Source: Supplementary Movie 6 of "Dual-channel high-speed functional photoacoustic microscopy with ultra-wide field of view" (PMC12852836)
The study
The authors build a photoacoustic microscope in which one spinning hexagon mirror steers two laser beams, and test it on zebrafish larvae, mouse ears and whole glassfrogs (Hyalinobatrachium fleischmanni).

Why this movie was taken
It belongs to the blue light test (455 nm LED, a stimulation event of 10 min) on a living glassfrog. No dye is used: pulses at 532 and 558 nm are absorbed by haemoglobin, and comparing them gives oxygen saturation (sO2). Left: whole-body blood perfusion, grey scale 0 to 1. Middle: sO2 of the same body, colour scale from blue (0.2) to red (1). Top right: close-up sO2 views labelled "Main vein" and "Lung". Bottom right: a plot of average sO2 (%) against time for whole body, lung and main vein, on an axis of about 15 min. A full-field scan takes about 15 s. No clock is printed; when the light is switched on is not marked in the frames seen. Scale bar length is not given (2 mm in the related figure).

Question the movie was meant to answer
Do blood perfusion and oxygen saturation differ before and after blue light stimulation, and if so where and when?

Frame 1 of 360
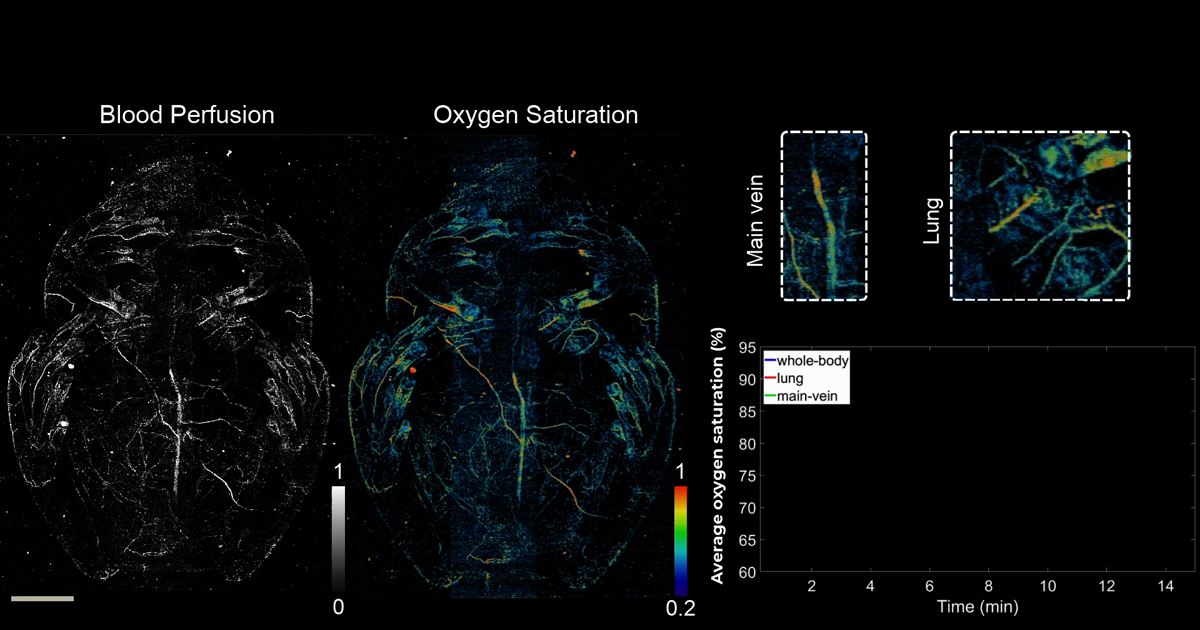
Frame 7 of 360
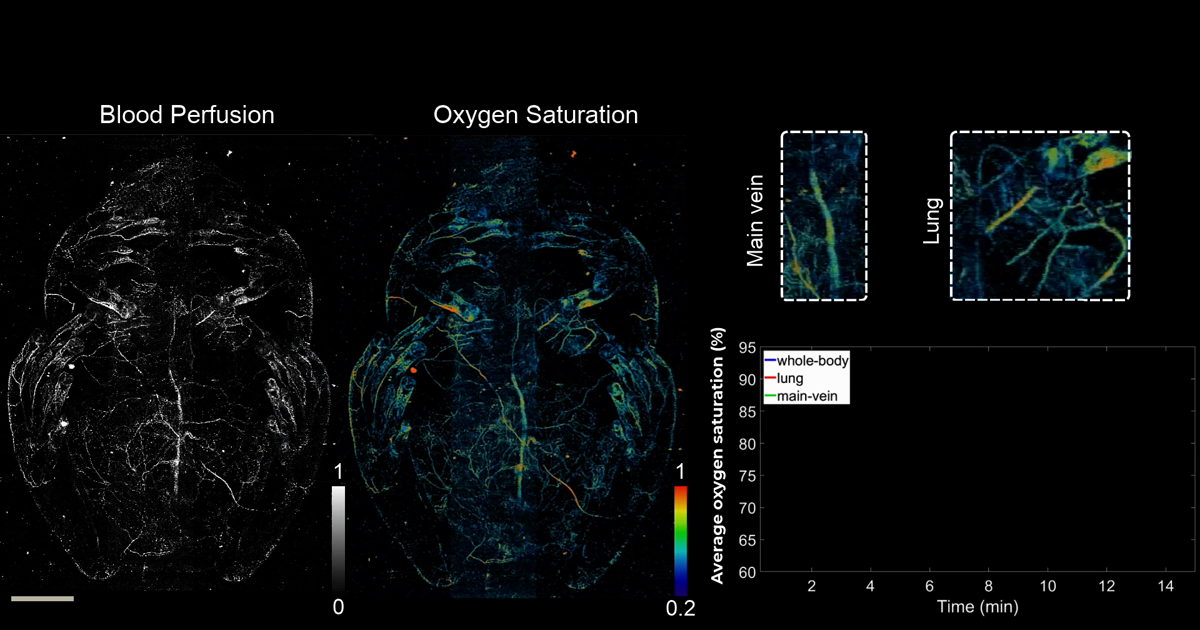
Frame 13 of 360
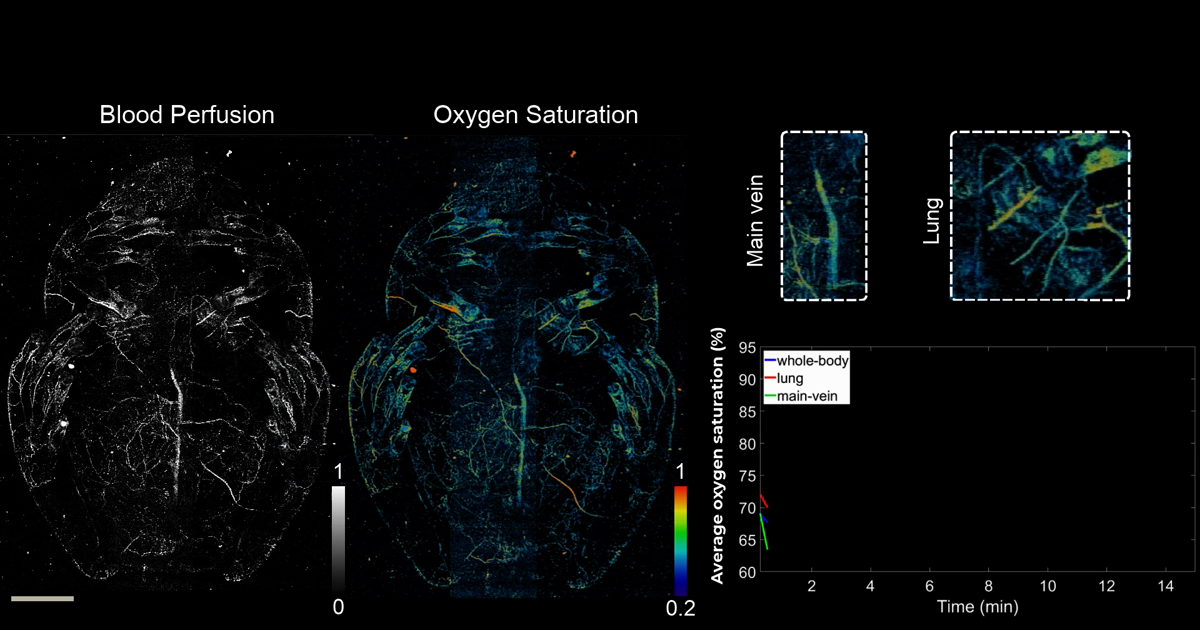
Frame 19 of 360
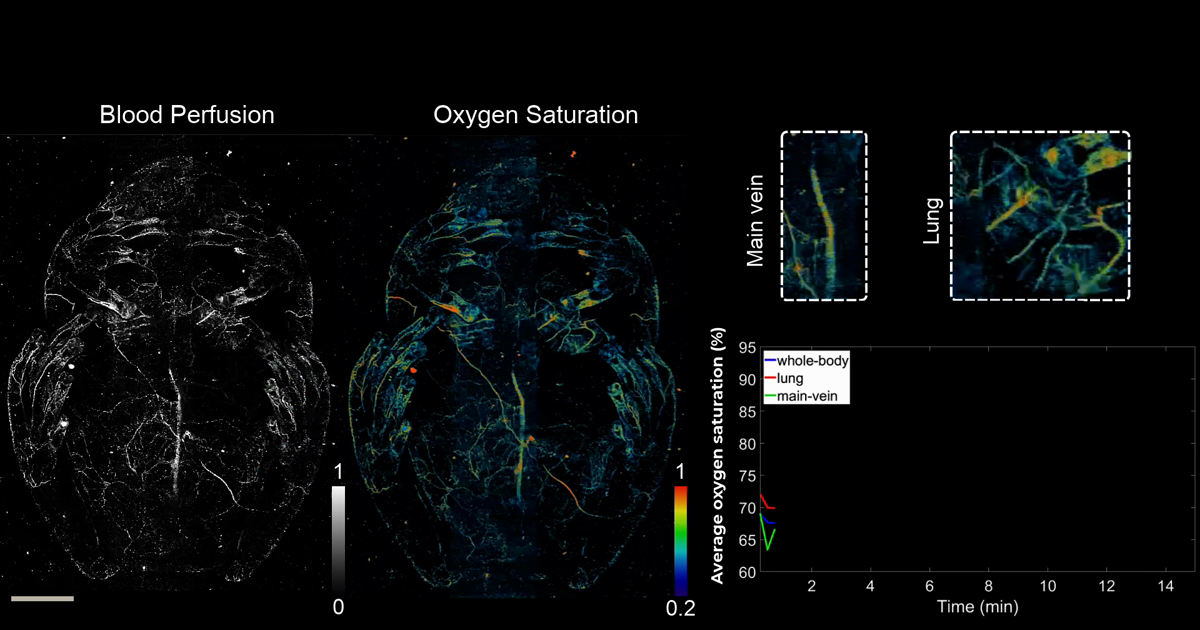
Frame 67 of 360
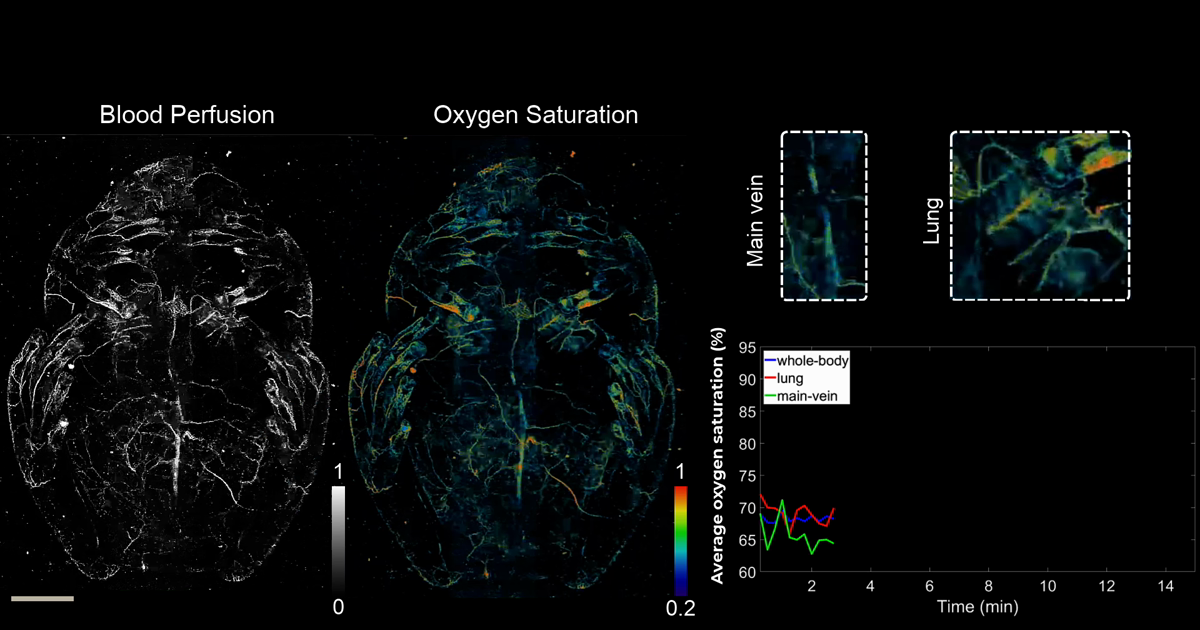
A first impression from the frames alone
Vein switches from least to most oxygenated region. Seen: before light the main vein mostly lies below the whole-body and lung averages (about 63-68%, with brief peaks near 71%). From the first light scan to the end it lies above both, by up to about 10 points. The lung does not lead the rise: it reaches only 71-72% when the vein reaches 82%. Established: a vein cannot exceed its arterial source through lower extraction alone, but frog skin can add oxygen to blood draining it. Inference: the reversal may reveal a light-driven switch toward skin-draining (cutaneous) oxygen return in the main vein. The alternative is that the lung and whole-body averages include many poorer or weak-signal vessels and are not arterial references.

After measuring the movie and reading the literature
Vein tops body oxygen average under blue light
When blue light brings blood back into one glassfrog's circulation, its large belly vein moves from reading slightly below the body's average oxygen level to well above it, but most of this gap disappears when the vein is compared with equally bright vessels, so the change in order is not evidence of oxygen arriving through the skin.

The test the reader's idea needs, a labelled artery and skin vein or blocked skin uptake, cannot be run on these data. What can be tested is whether the change of order means anything.

A glassfrog at rest keeps most of its red cells in the liver. When the blue light comes on, blood refills the body and the displayed oxygen saturation rises everywhere. In the plot the belly vein goes from 66.4 % against 68.5 % for the body to 82.7 % against 75.9 %, and lies above the body in 37 of 37 readable light scans but only 3 of 16 earlier ones. The region labelled 'lung' does not lead. This is one frog and one light event.

The order is a poor guide to where oxygen enters. Strong pixels read as more oxygenated than weak ones (rank correlation 0.50-0.60), and the vein's signal more than doubles while the body's barely changes. Against equally strong pixels the vein has no lead before light and 1.8 points in light, instead of 12.9. With my own mask the vein was slightly above the body even before light.

The reversal does not need light. In Movie 5 the same vein falls from above the body average (86 of 86 awake images) to below it (0 of 9 above) as the frog falls asleep, and matching again removes the awake lead, to -0.9 points.

Several measurements go the other way. In the mouse ear, where hypoxia truly changes vessel oxygen, the matching keeps the difference but halves its range, so it may over-correct in the frog. A coarser match on a saturated grey scale leaves 5-14 points. Bright vessels can look poorly oxygenated in hypoxia, so the vein's high reading may be real. The mouse control also shows large vessels crossing the average of the rest when inhaled oxygen changes, with no skin route needed.

My reading, about 70 % likely, is that dim pixels dilute the body average while the big vein shows the full swing. Fast flow with low extraction is the main rival. Skin-derived oxygen is not supported: visible tributaries read lower than the vein. The 'lung' label is uncertain, since the figure's third region is 'Pelvis' and its trace differs.

The source paper reports the rise and plots the vein going from below baseline to far above the body (Fig. 6e) without discussing the order. That region averages are biased by noisy pixels is known (PMC13595085). Little is left as new.

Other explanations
1. Real high venous oxygen from fast flow and low extraction once red cells leave the liver (about 20 % as main cause of the order change; likely part of the vein's own rise). For: all regions rise together; other large bright vessels rise from 0.64 to 0.87; points a-e above. Against as cause of the order: matching removes most of the gap in both frog movies.
2. Light-driven cutaneous oxygen return, the reader's idea (about 3 %). The tests it needs (identified artery and skin vein; blocked skin uptake) CANNOT be run here. For: skin-oxygenated blood does return to the right atrium in cutaneous-breathing frogs. Against: tributaries average 0.77 against 0.91 in the vein (weak, since thin vessels read low); the reversal also occurs at the sleep transition, so light is not needed; established anatomy: the main cutaneous vein does not drain into the ventral abdominal vein, though thigh and ventral-skin blood can.
3. 'Main vein' mislabelled or mixed with arterial blood (about 3 %): its course fits the abdominal vein, the name in Fig. 6e; not testable.
4. Blue-light interference with detection or unmixing (about 3 %): against, the reversal at the sleep transition and the segment-by-segment refilling over scans 21-24.

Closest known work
Nearest: PMC12852836 (source; opened): same data, vein rises most and crosses the body trace in Fig. 6e. Left as new: only the remark on order, its repeat in Movie 5, and its dependence on signal strength.
PMC13595085 (opened, passages): noise-dominated pixels bias region-averaged photoacoustic sO2; same mechanism, but not microscopy of frogs.
PMC13570341 (opened, passages): anaesthetised Xenopus, low blood pO2 with little arteriovenous difference, skin blood returning to the right atrium; no light, no glassfrog, no abdominal vein.
PMC8716924 (abstract only): blue-light relaxation of mouse colon muscle via opsin 3; not venous oxygen.
The original report of red-cell storage in the glassfrog liver was not found in the open search.

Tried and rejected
Within-period link between vein sO2 and perfusion: none. Late-filling vein segment (260-285) reads lower than neighbours in scans 21-23 and somewhat lower later; too small and close to a side vessel. Matching on perfusion grey level: inconclusive, display saturates. 'Bright is always red' display rule: rejected by hypoxic M1. Small matched lead as a general vein property: rejected, absent in Movie 5. Movie 5 was decoded with Movie 6's colour bar, having none of its own in the frames seen. All image sO2 values come from a compressed colour display; differences are safer than absolute values. Movies 1, 3 and 4 not opened (scanner scheme; zebrafish without sO2).

